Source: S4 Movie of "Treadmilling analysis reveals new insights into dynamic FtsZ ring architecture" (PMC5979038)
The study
The authors put purified E. coli FtsZ variants, fused to YFP and a membrane-targeting sequence (mts, from MinD), on flat supported lipid bilayers without the natural anchor FtsA. They add GTP and Mg2+ and image how the protein organises itself. There are no cells in the movie.

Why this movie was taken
To compare three variants side by side. Left, FtsZ-YFP-mts: mts at the C-terminus, 0.5 µM. Middle, T108A: the same construct with a point mutation used to remove GTPase activity, 0.2 µM. Right, mts-FtsZ-YFP (mts-H-FtsZ-YFP in the paper): mts at the N-terminus, 1.25 µM. The matching figure gives 4 mM GTP and 5 mM Mg2+. Grey signal is YFP seen by TIRF microscopy, so brighter means more FtsZ at the membrane. Images every 3 s, played at 16 frames per second; no clock is printed, and the time since GTP addition is not stated. Each panel has a scale bar of unstated length.

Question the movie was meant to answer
What structures does each variant form on the membrane, do they move, and if so how, and do the variants differ?

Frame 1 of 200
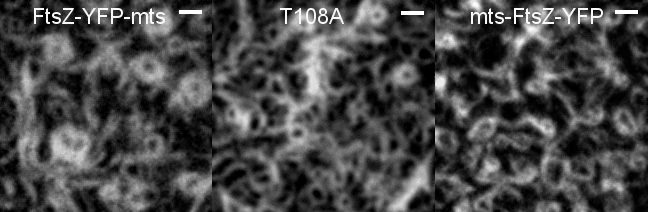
FtsZ, the bacterial tubulin homologue, binds GTP and joins head to tail into polar, intrinsically curved protofilaments. Each subunit helps complete the GTPase site of its neighbour, so hydrolysis destabilises the polymer. In cells, filaments treadmill, gaining subunits at one end and losing them at the other, while FtsZ's C-terminal tail binds FtsA and ZipA at the membrane. Here the fused mts replaces those anchors, so any organisation must come from FtsZ, GTP and the bilayer. T108A tests whether GTP turnover is needed for assembly, motion or both; moving the mts to the N-terminus tests whether the face the filament presents to the lipid matters.

All three variants have already assembled on the membrane. FtsZ-YFP-mts forms broad, hazy rings with dark centres among looser bands, probably many short filaments curving together. T108A also closes into rings, mostly small and thin-walled in a crowded mesh with a few dense bundles, so normal GTPase activity seems unnecessary for curvature. mts-FtsZ-YFP makes loops joined by bent bundles around nearly bare membrane, so the N-terminal anchor also permits curved assembly. Protein concentrations differ, so density and brightness cannot rank the variants. One frame cannot show whether any ring is turning over.

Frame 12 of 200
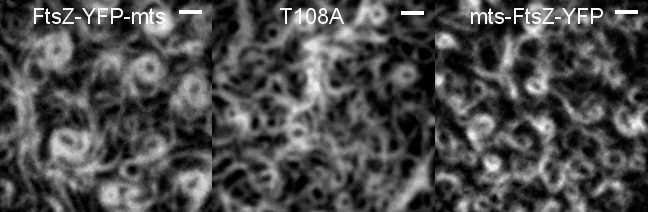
FtsZ-YFP-mts rings already carry filaments around their rims in one direction. Over about 33 s the rings stay in place, but brightness fluctuations along the rims of the followed rings move clockwise as displayed, most clearly in small rings at about 6-7 degrees per second. Treadmilling, in which subunits join one end of polar filaments and leave the other, is the likely cause; whole filaments sliding around the ring would look similar. Strands between rings shift, fade and reappear within a few frames, and one ring sharpens around a distinct central hole. A ring that stays put amid this flux is probably a steady state.

mts-FtsZ-YFP also remodels: the long bundle linking two loops breaks up, one elongated loop becomes more compact, and small closed rings become more prominent. Fragmentation, annealing or sliding of filaments could contribute alongside subunit exchange.

T108A holds its central bundle and isolated ring, much of its mesh remains recognisable, and its isolated ring shows no rotation. Its finer strands still bend and reconnect, so it is slowed rather than frozen; filament diffusion or residual GTPase activity, reported for this mutant (PMC8175707), could explain that.

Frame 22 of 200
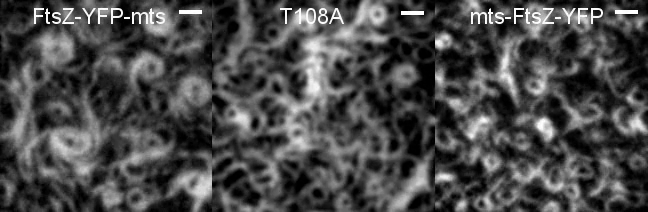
FtsZ-YFP-mts exchanges filaments between its rings and the surrounding strands over these 30 s, so its rings behave as open swirls rather than sealed circles. Above the largest ring, a strand fades, returns within seconds and then runs into the rim. A neighbouring ring gains a distinct curved tail, and a small arc appears nearby. Rim fluctuations still run clockwise as displayed in most small rings, so the swirls have a direction of travel; the largest ring, with strands crossing its rim, gives no clear direction. Polar filaments that grow and shrink along a rim would produce this, and drifting filaments captured sideways could add to it.

mts-FtsZ-YFP turns over its loops rather than just deforming them: one bright loop loses its outline and becomes an irregular cluster, while another condenses into a compact bright patch. Fluctuations along several of its rings run the opposite way, counter-clockwise, so moving the membrane anchor to the N-terminus probably changes which face of the polar filament meets the lipid.

T108A keeps its central bundle, isolated ring and most of its mesh, with small shifts in fine strands and no rotation. That persistence strengthens the case that GTP turnover drives the faster remodelling, although concentration also differs.

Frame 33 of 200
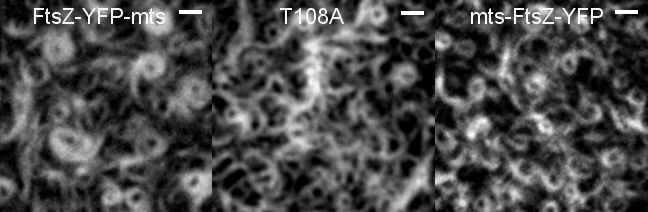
FtsZ-YFP-mts now closes open arcs and swirls into rings, showing that the openness I described earlier can be a passing state. Over about 33 s, the largest swirl loses its long side strands, and the arm along its flank merges into a thicker, more continuous oval wall with a short tail. The small arc above it curls into a ring within about 12 s, then becomes thinner and fainter. Intrinsic filament curvature probably guides growth and lateral capture around the circle, while subunit loss trims strands outside it. Another swirl keeps its tail, so closure is not synchronous. Most small rings keep carrying fluctuations clockwise, but the largest ring gives no consistent direction while its wall is being rebuilt.

mts-FtsZ-YFP shifts locally from bundles to rings: its straight bundle shortens and fades as small rings become clearer nearby, and some of these carry fluctuations counter-clockwise. A bright compact patch also loosens into a curved strand, so condensation there was reversible.

T108A keeps its main bundle, isolated ring and most of its mesh, with only slight local rearrangement and no rotation, again consistent with slow turnover.

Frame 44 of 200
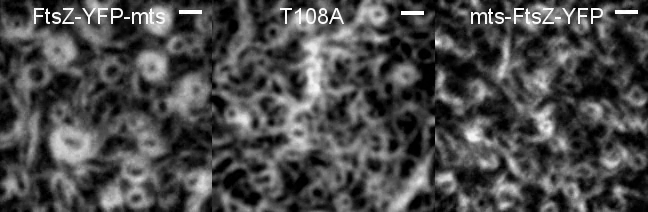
FtsZ-YFP-mts is shifting filaments from loose strands into discrete rings, extending the closure seen earlier. The largest ring brightens by about a fifth over about 20 s while the rest of its field hardly changes, so it is gaining more FtsZ than it loses. Its tail lengthens briefly, then shrinks back to the rim. The swirl that had kept its tail also becomes a round ring with a small hole, and nearby a strand breaks up as a small ring closes beside it. Filaments could be captured from the strands or assemble anew from solution; YFP intensity cannot separate these. As the largest wall becomes continuous, its fluctuations now run clockwise too, at about 5 degrees per second, so the ring grows while filaments circulate within it.

mts-FtsZ-YFP moves locally the other way: thin, nearly straight strands now link the upper bundle to a bright cluster, while a nearby ring loses its outline. Its bundles and rings therefore seem to interconvert, rather than bundles simply giving way to rings. Two of its rings still circulate counter-clockwise.

T108A keeps its bundle, isolated ring and most of its mesh without rotation, again fitting slow turnover.

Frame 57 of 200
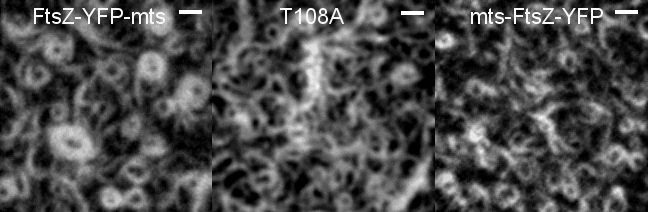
FtsZ-YFP-mts keeps its largest ring near a steady state while filaments flow around it. After the earlier gain, the ring holds its size and roughly its brightness over about 39 s, becoming only a little more oval, so gain and loss now seem nearly balanced; its rim fluctuations run clockwise, as they do in every ring followed here. Strands beside and below it lengthen, reach toward neighbouring rings, then fade within about 10-20 s. One small ring briefly carries a long curved tail before compacting into a round patch, while an older swirl beside it loses its hole. Elsewhere, a new arc strengthens and persists. Curved filaments grow, join and shorten more visibly outside the rings, because overlapping filaments in a dense rim leave only faint moving fluctuations.

mts-FtsZ-YFP dismantles its upper straight bundle, while its central cluster opens into branched strands and small rings become clearer nearby, supporting two-way interconversion. Its rings show no common direction while they are rebuilt this fast.

T108A retains its bundle, isolated ring and most of its mesh, with no rotation.

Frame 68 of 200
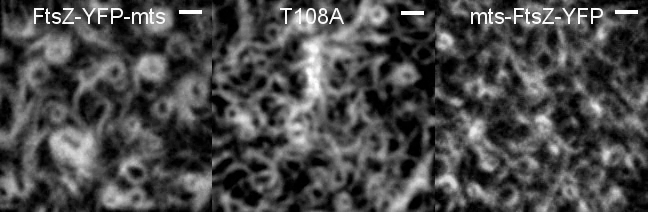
FtsZ-YFP-mts is loosening some established rings while building longer curved strands around them, so the balance I described for the largest ring was temporary. Over about 33 s that ring goes from a closed oval to a lopsided, notched shape, and its hole stretches into an off-centre slit. Its wall stays bright and shows clear clockwise circulation, about 4 degrees per second or one turn in about 90 s, so filaments are being redistributed along a moving rim rather than the whole ring disassembling. Just above it, a short arc bends within about 18 s into a wide open loop with arms on both sides. Growth, annealing or capture of drifting filaments could all extend it. A large swirl farther away develops a tail, then dims and loses its outline, while a small ring beside it becomes clearer.

mts-FtsZ-YFP breaks its central branched strands into compact patches within about 15 s, then forms thin, straighter strands above them, again reversing between forms. Some of its small rings circulate counter-clockwise.

T108A keeps its bundle, isolated ring and most of its mesh, with no rotation.

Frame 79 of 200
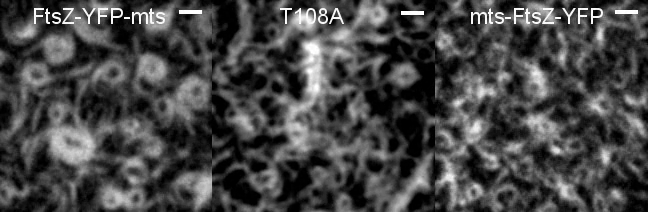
FtsZ-YFP-mts swings back from long strands to compact rings, so the loosening I described last time was a fluctuation rather than the start of disassembly. Over about 33 s the largest ring evens out its notched wall into a smooth oval around a narrow, slit-like hole, and its lower tail shrinks. The wide loop above it breaks up within about 20 s: one arm thins and the other fades away, while the small ring between them goes from a hooked swirl to a closed circle. Elsewhere an arc curls into a ring within about 12 s. Strands outside rings seem shorter-lived, perhaps because filaments in a rim have more neighbours to hold them. Most rims still carry fluctuations clockwise, so the rings recover their shape without stopping their circulation.

mts-FtsZ-YFP gathers a loose upper loop from scattered strands in about 15 s, while a bright ring near the edge fades, again without settling into one form.

T108A keeps its main bundle and its isolated ring; fine mesh shifts locally, consistent with slow rearrangement. Its image contrast flickers between frames, so the darker gaps around the bundle need not mean that filaments were lost.

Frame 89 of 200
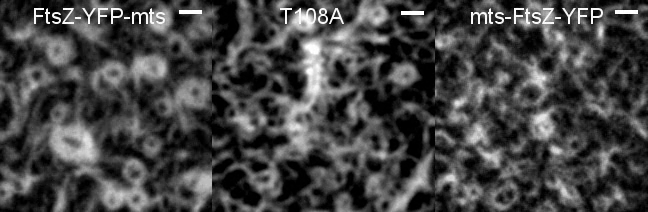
FtsZ-YFP-mts keeps remodelling its largest ring unevenly while holding most of it in place. Over about 30 s a strand from above merges with the rim, the adjoining flank brightens within about 9 s, and a blunt corner then extends farther along the same side. That order runs the way the other rings circulate, clockwise as displayed, so filaments may enter at the strand and move on around the rim; the big ring itself is too disturbed here to give a clear direction, and uneven growth and loss would look similar. The small rings beside it fade to one faint ring, whereas a ring below becomes more clearly closed, so turnover is not synchronised across the membrane.

mts-FtsZ-YFP now shifts locally toward rings: its central patch condenses into a compact ring, and a larger, thinner ring clears beneath the upper loop. The N-terminal anchor therefore still permits closure amid continuous reorganisation.

T108A retains its bundle, isolated ring and most of its mesh. The small ring at the bundle's foot fills in and becomes less distinct, again fitting slow rearrangement.

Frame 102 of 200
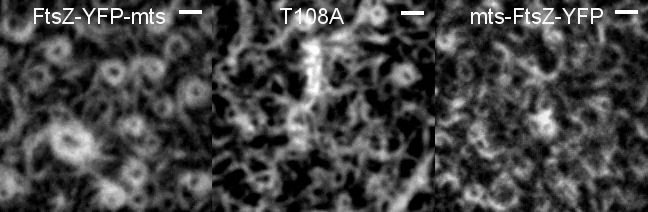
FtsZ-YFP-mts captures a long strand into its largest ring while building a new ring from loose filaments, so established rings and new assembly coexist. Within about 18 s, a curved strand beside the ring joins its upper shoulder as a long tail. The tail then fades and shortens to a hooked arm, while the ring stays thick-walled. The blunt corner on the opposite flank softens in place, so corners mark where strands meet the rim and do not travel with it. The faint fluctuations within the rim do travel, clockwise in all seven rings followed. Nearby, scattered strands condense into a patch within about 18 s, and this opens into a small ring over the next 20 s. Intrinsic curvature and lateral attraction could drive that closure.

mts-FtsZ-YFP loses the ring beneath its upper loop and forms a wider cup-shaped arc there, while its central ring fills in as an irregular patch. Closure is again reversible, and some smaller rings circulate counter-clockwise.

T108A retains its bundle and isolated ring; strands at the bundle's foot form a hook, so slow local rearrangement continues without rotation.

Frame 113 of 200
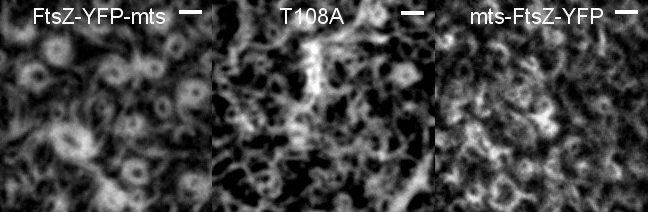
FtsZ-YFP-mts tightens several loose swirls into rings while its largest ring sheds one arm and links to a neighbour, so filaments outside the rim rearrange more freely than the ring itself. A swirl farther up opens a sharp hole within about 12 s and keeps it, with strong clockwise circulation. The largest ring's hooked arm stays long for about 12 s, then fades, and by the end a strand spans from its opposite end to a bright patch. Its flank brightens briefly and evens out. That large bright sector does not travel, but the finer fluctuations along the same rim do, clockwise at about 4 degrees per second, as expected if filaments treadmill past places where strands attach.

mts-FtsZ-YFP again trades forms: its cup-shaped arc weakens, its central patch becomes a branched strand, and small rings clear nearby. Its rings circulate counter-clockwise.

T108A retains its bundle, hook and isolated ring. Fine strands at the bundle's top gather into a thicker link, perhaps by lateral association, which need not require rapid GTP turnover.

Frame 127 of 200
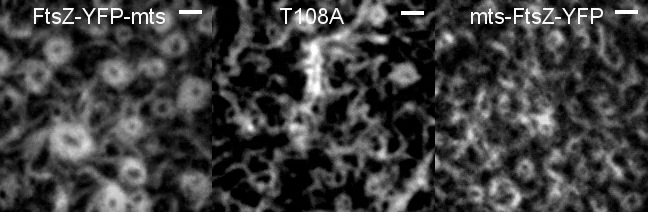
FtsZ-YFP-mts rounds up its largest ring while swapping the strands attached to it, so the ring outlasts its connections. Within about 15 s it loses the link to the bright patch below and the pointed end there retracts. A new strand meanwhile builds toward a ring above and stays on the opposite shoulder, bending and thinning in places. The wall stays thick and the slit-like hole persists, fitting balanced gain and loss. A smaller neighbour blurs for roughly 15-20 s, then recovers a faint hole in the same place. Filaments left at the site may have guided re-closure, though fresh assembly is possible. Fluctuations run clockwise along all the rims followed, so these FtsA-free rings circulate as those anchored by FtsA are known to do.

mts-FtsZ-YFP thins its central cluster and branched strands, yet one lower ring persists throughout and circulates counter-clockwise, so a ring can last while its filaments keep moving.

T108A keeps its bundle, isolated ring and mesh, and shows no rotation. Contrast flicker makes small changes in its ring's hole unreliable.

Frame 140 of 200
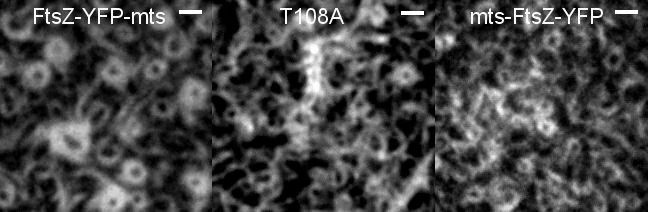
FtsZ-YFP-mts builds two new rings beside its largest ring while a neighbouring one disassembles, so ring number reflects continuing birth and loss. Below the large ring's flank, strands around a bare gap bend into an arc and close into a thin-walled circle within about 20 s. Near its upper shoulder, a narrow oval loop closes over a similar time. Another ring close by loses its hole and fades. Curved filaments probably wrap the gap by growth and lateral capture; no transfer of FtsZ from the dying ring is shown. The largest ring grows corners where strands attach, yet keeps its hole, and fluctuations along it and the other established rings continue clockwise.

mts-FtsZ-YFP gathers its central cluster into a small ring joined to curved strands, and this ring circulates counter-clockwise at about 3-4 degrees per second. The lower ring I called persistent loses its clear outline.

T108A keeps its bundle and isolated ring. Its mesh seems denser almost at once near the end, probably a contrast effect, so I would not infer rapid assembly.

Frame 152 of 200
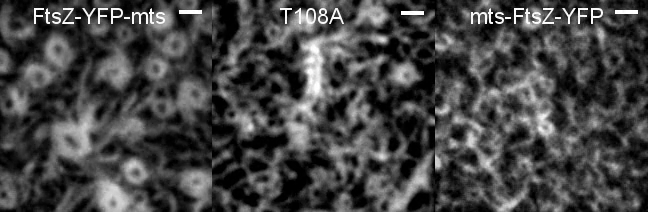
FtsZ-YFP-mts opens the thin ring below its largest ring's flank and stretches the oval at its upper shoulder, so closure alone does not make a ring stable. Within about 12-15 s the thin circle unrolls into a hook, then survives as a shallow arc around the same bare gap. The narrow oval lengthens among straighter strands running from the large ring's shoulder and its wall thins on one side, but its central gap remains. Thin walls probably hold few overlapping filaments, so losing some opens the circle; the large ring keeps its hole even as its outline shrinks and sprouts arms. Farther away, an established ring opens a clear hole. Rim fluctuations still run clockwise, clearly so in the largest ring at about 3 degrees per second.

mts-FtsZ-YFP keeps the small ring in its central cluster throughout, still circulating counter-clockwise, yet nearby a small loop opens into a wide arc around a bare gap, a lower ring fades and a straighter strand forms above.

T108A keeps its bundle and isolated ring, while the small ring at the bundle's foot is now a filled patch. Its apparent mesh density falls and partly recovers within seconds, supporting a contrast effect rather than assembly.

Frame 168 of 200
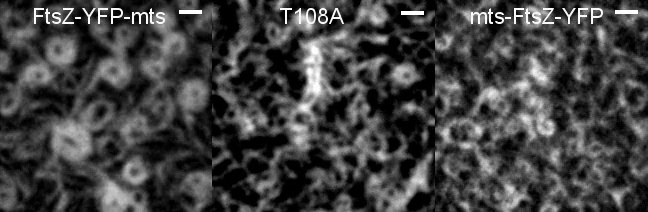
Mts-FtsZ-YFP closes the wide arc from the last note into a complete ring, so that opening was a step between closed forms. Within about 15 s the arc curves round the bare gap, and by about 24 s it forms a thin-walled oval. Over the next 24 s this stays in place, but its wall becomes patchy, probably from uneven gain and loss of filaments. The small ring in the central cluster again persists, while the straight bundle far below shrinks to an irregular patch.

FtsZ-YFP-mts re-closes the stretched oval beside its largest ring around the gap it had kept. Its wall evens out and rounds over about 25 s, so opening was reversible and the surviving arc probably guided it. The thin ring below the flank also nearly closes within about 12 s, then frays again. The largest ring rounds up and drops most of its arms, while a small ring farther away blurs. Clockwise circulation continues in most of the rings.

T108A keeps its bundle and isolated ring, and a small gap among the strands at the bundle's foot becomes clearer, a slow local rearrangement without rotation.

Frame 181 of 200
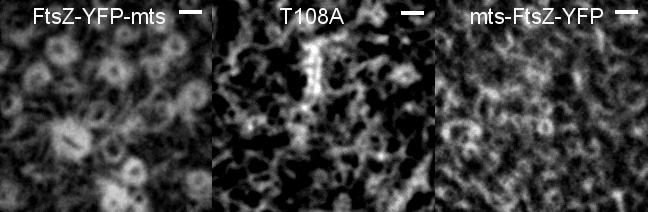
FtsZ-YFP-mts closes the frayed ring below its largest ring's flank while the oval ring at the upper shoulder fades but survives. The lower ring tightens around its gap within about 20 s, becomes irregular, and is a clear circle by the end. The oval becomes thinner and fainter, yet keeps its hole throughout. These two thin rings have therefore held their places for over two minutes, opening and re-closing on the arcs that remain, perhaps because leftover filaments, or strands leaving the large rim there, favour reassembly. That rim keeps its thick wall and slit, while its long upper strand gives way to short, fine strands around it. The direction of travel is clear in fewer rims than before; where it is clear, it is clockwise.

mts-FtsZ-YFP disperses the dense bundles of its central cluster, yet the small ring there persists and circulates counter-clockwise. Next to it, an arc closes into an oval within about 12 s and breaks up within another 9 s. Neighbouring assemblies thus have very different lifetimes, perhaps because the surviving ring replaces lost filaments more efficiently.

T108A keeps its bundle, and its isolated ring stays in place without rotating; the gap at the bundle's foot remains open.

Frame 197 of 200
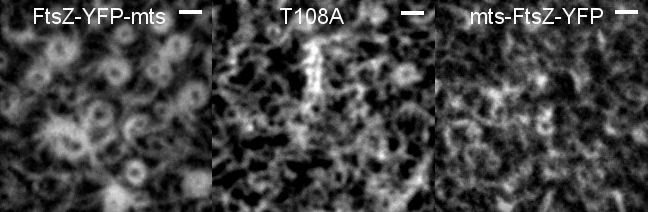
FtsZ-YFP-mts thickens the oval ring at its largest ring's upper shoulder: the faint wall grows brighter and more even over about 45 s around a hole that has stayed open, so an existing ring is gaining filaments. The thin ring below the flank stretches, frays and partly re-closes at the same place. A nearby patch unfolds into an open, C-shaped swirl during the last 15 s or so. Meanwhile the largest ring widens its slit into an oval hole, then frays along its upper flank, showing that even thick rims loosen. Fluctuations along it nevertheless still run clockwise at about 5 degrees per second, so fraying at the edge does not stop circulation.

mts-FtsZ-YFP keeps its small central ring, circulating counter-clockwise at nearly 3 degrees per second, but this gains a side arm and its upper rim becomes less distinct. A strand briefly joins it to a loop across the cluster, then turns patchy, while a diffuse area nearby condenses into a compact patch.

T108A keeps its bundle and isolated ring without rotation. The hole of that ring flickers with the image contrast, so I infer no opening or closing.

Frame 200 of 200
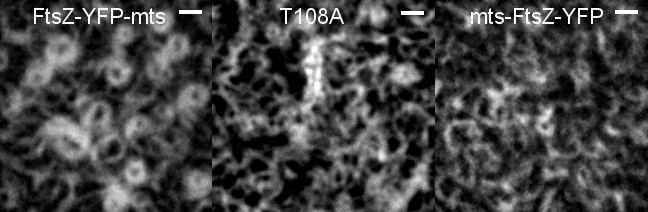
FtsZ-YFP-mts draws the frayed upper flank of its largest ring back into a denser, smoother arm within about 9 s, so the loosening I described was brief. Loose filaments probably realigned with the rim or depolymerised. The hole narrows, and one curved tail remains. The ring at its upper flank stretches into an oval, while the thin ring below the flank shows a clear hole. The nearby C-shaped swirl becomes a more compact arc. Nine seconds is too short to judge rotation afresh.

mts-FtsZ-YFP keeps its small central ring as a bright patch farther up fades. T108A keeps its bundle and mesh; its isolated ring's hole comes and goes between frames with the contrast.

Overall, all three variants form curved structures without FtsA. FtsZ-YFP-mts rings circulate clockwise as displayed, mts-FtsZ-YFP rings counter-clockwise and more slowly, and T108A rings do not rotate. Directional motion therefore follows GTP hydrolysis, while its sense follows the end that carries the membrane anchor. Treadmilling of polar filaments fits best, though whole-ring movement would give the same pattern without single-molecule tracking, and concentrations differ.

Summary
FtsZ joins head to tail on GTP into polar, curved filaments. The fused mts holds them on the bilayer, where they can associate sideways, while GTP hydrolysis destabilises subunit contacts. All three variants are already assembled at 0 s.

FtsZ-YFP-mts moves from hazy rings and bands to more discrete rings by about 2 min (frame 44). It then hovers around a fluctuating steady state: the largest ring stays in place for the whole 10 min while its arms, outline and hole change, and fluctuations along its rim circulate clockwise as displayed. Two thin rings that form beside it at about 7 min open and re-close at the same sites until the end.

mts-FtsZ-YFP converts between loops, straight bundles and patches, and its rings circulate counter-clockwise. Its early loops around large bare gaps give way to a more even network by about 5 min (frame 102).

T108A keeps its main bundle for 10 min and its rings do not rotate. Its mesh rearranges slowly, and some small rings fill in, such as the one at the bundle's foot.

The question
The movie answers most of it. The structures are thick rings and swirls with loose strands (FtsZ-YFP-mts), a mesh with small rings and bundles (T108A), and loops, arcs and bundles (mts-FtsZ-YFP; frames 1, 44).

They move differently. Following rims through 60 s windows, about 91% of FtsZ-YFP-mts ring readings run clockwise (58 of 64), about 86% of mts-FtsZ-YFP readings run counter-clockwise (83 of 97), and T108A splits evenly (42 of 76). The same rings recur in successive windows. FtsZ-YFP-mts rims travel at about 4-7 degrees per second, one turn in roughly 55-85 s; the two clearest mts-FtsZ-YFP rings at about 3. T108A shows no rotation, although motion of the size seen in the active rings would have been detected. After one minute, patterns correlate with themselves at 0.78, 0.96 and 0.60 for FtsZ-YFP-mts, T108A and mts-FtsZ-YFP.

So hydrolysis appears to drive circulation and fast turnover but is not needed at normal rates for curvature, and the end carrying the anchor appears to set the sense. This fits treadmilling: other work reports directional vortices of FtsZ-YFP-mts on flat membranes and T108A rings that lack dynamic treadmilling (PMC8175707). The movie alone cannot separate subunit exchange from filaments sliding as units; single-molecule tracking would. Protein concentrations also differ between panels.

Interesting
1. Moving the mts to the N-terminus reverses rotation and probably slows it (frames 12-44, 102-152). Presenting the opposite face of a polar, curved filament to the lipid would flip its handedness. I am confident of the reversal, less so of the speed, because mts-FtsZ-YFP rings are small and remodel quickly. Test: match surface densities, track single subunits, and vary the linker.

2. Thin FtsZ-YFP-mts rings can last as long as thick ones. One thin-walled ring near the largest stays for about 8 min (frames 42-200), and the two beside it re-close on surviving arcs (frames 139-200). Circulating filaments may maintain a ring, with the remaining arc as template. Confidence is good for persistence and low for templating. Test: bleach rings (FRAP) and correlate wall intensity with lifetime.

3. T108A slowly fills in small rings while its bundle persists (frames 1, 80, 152). Filaments may anneal and associate sideways when hydrolysis no longer removes them; residual GTPase activity (PMC8175707) could permit the slow change. Confidence is low to moderate because contrast flickers. Test: measure GTPase activity in this assay and image bundles by electron microscopy or AFM.

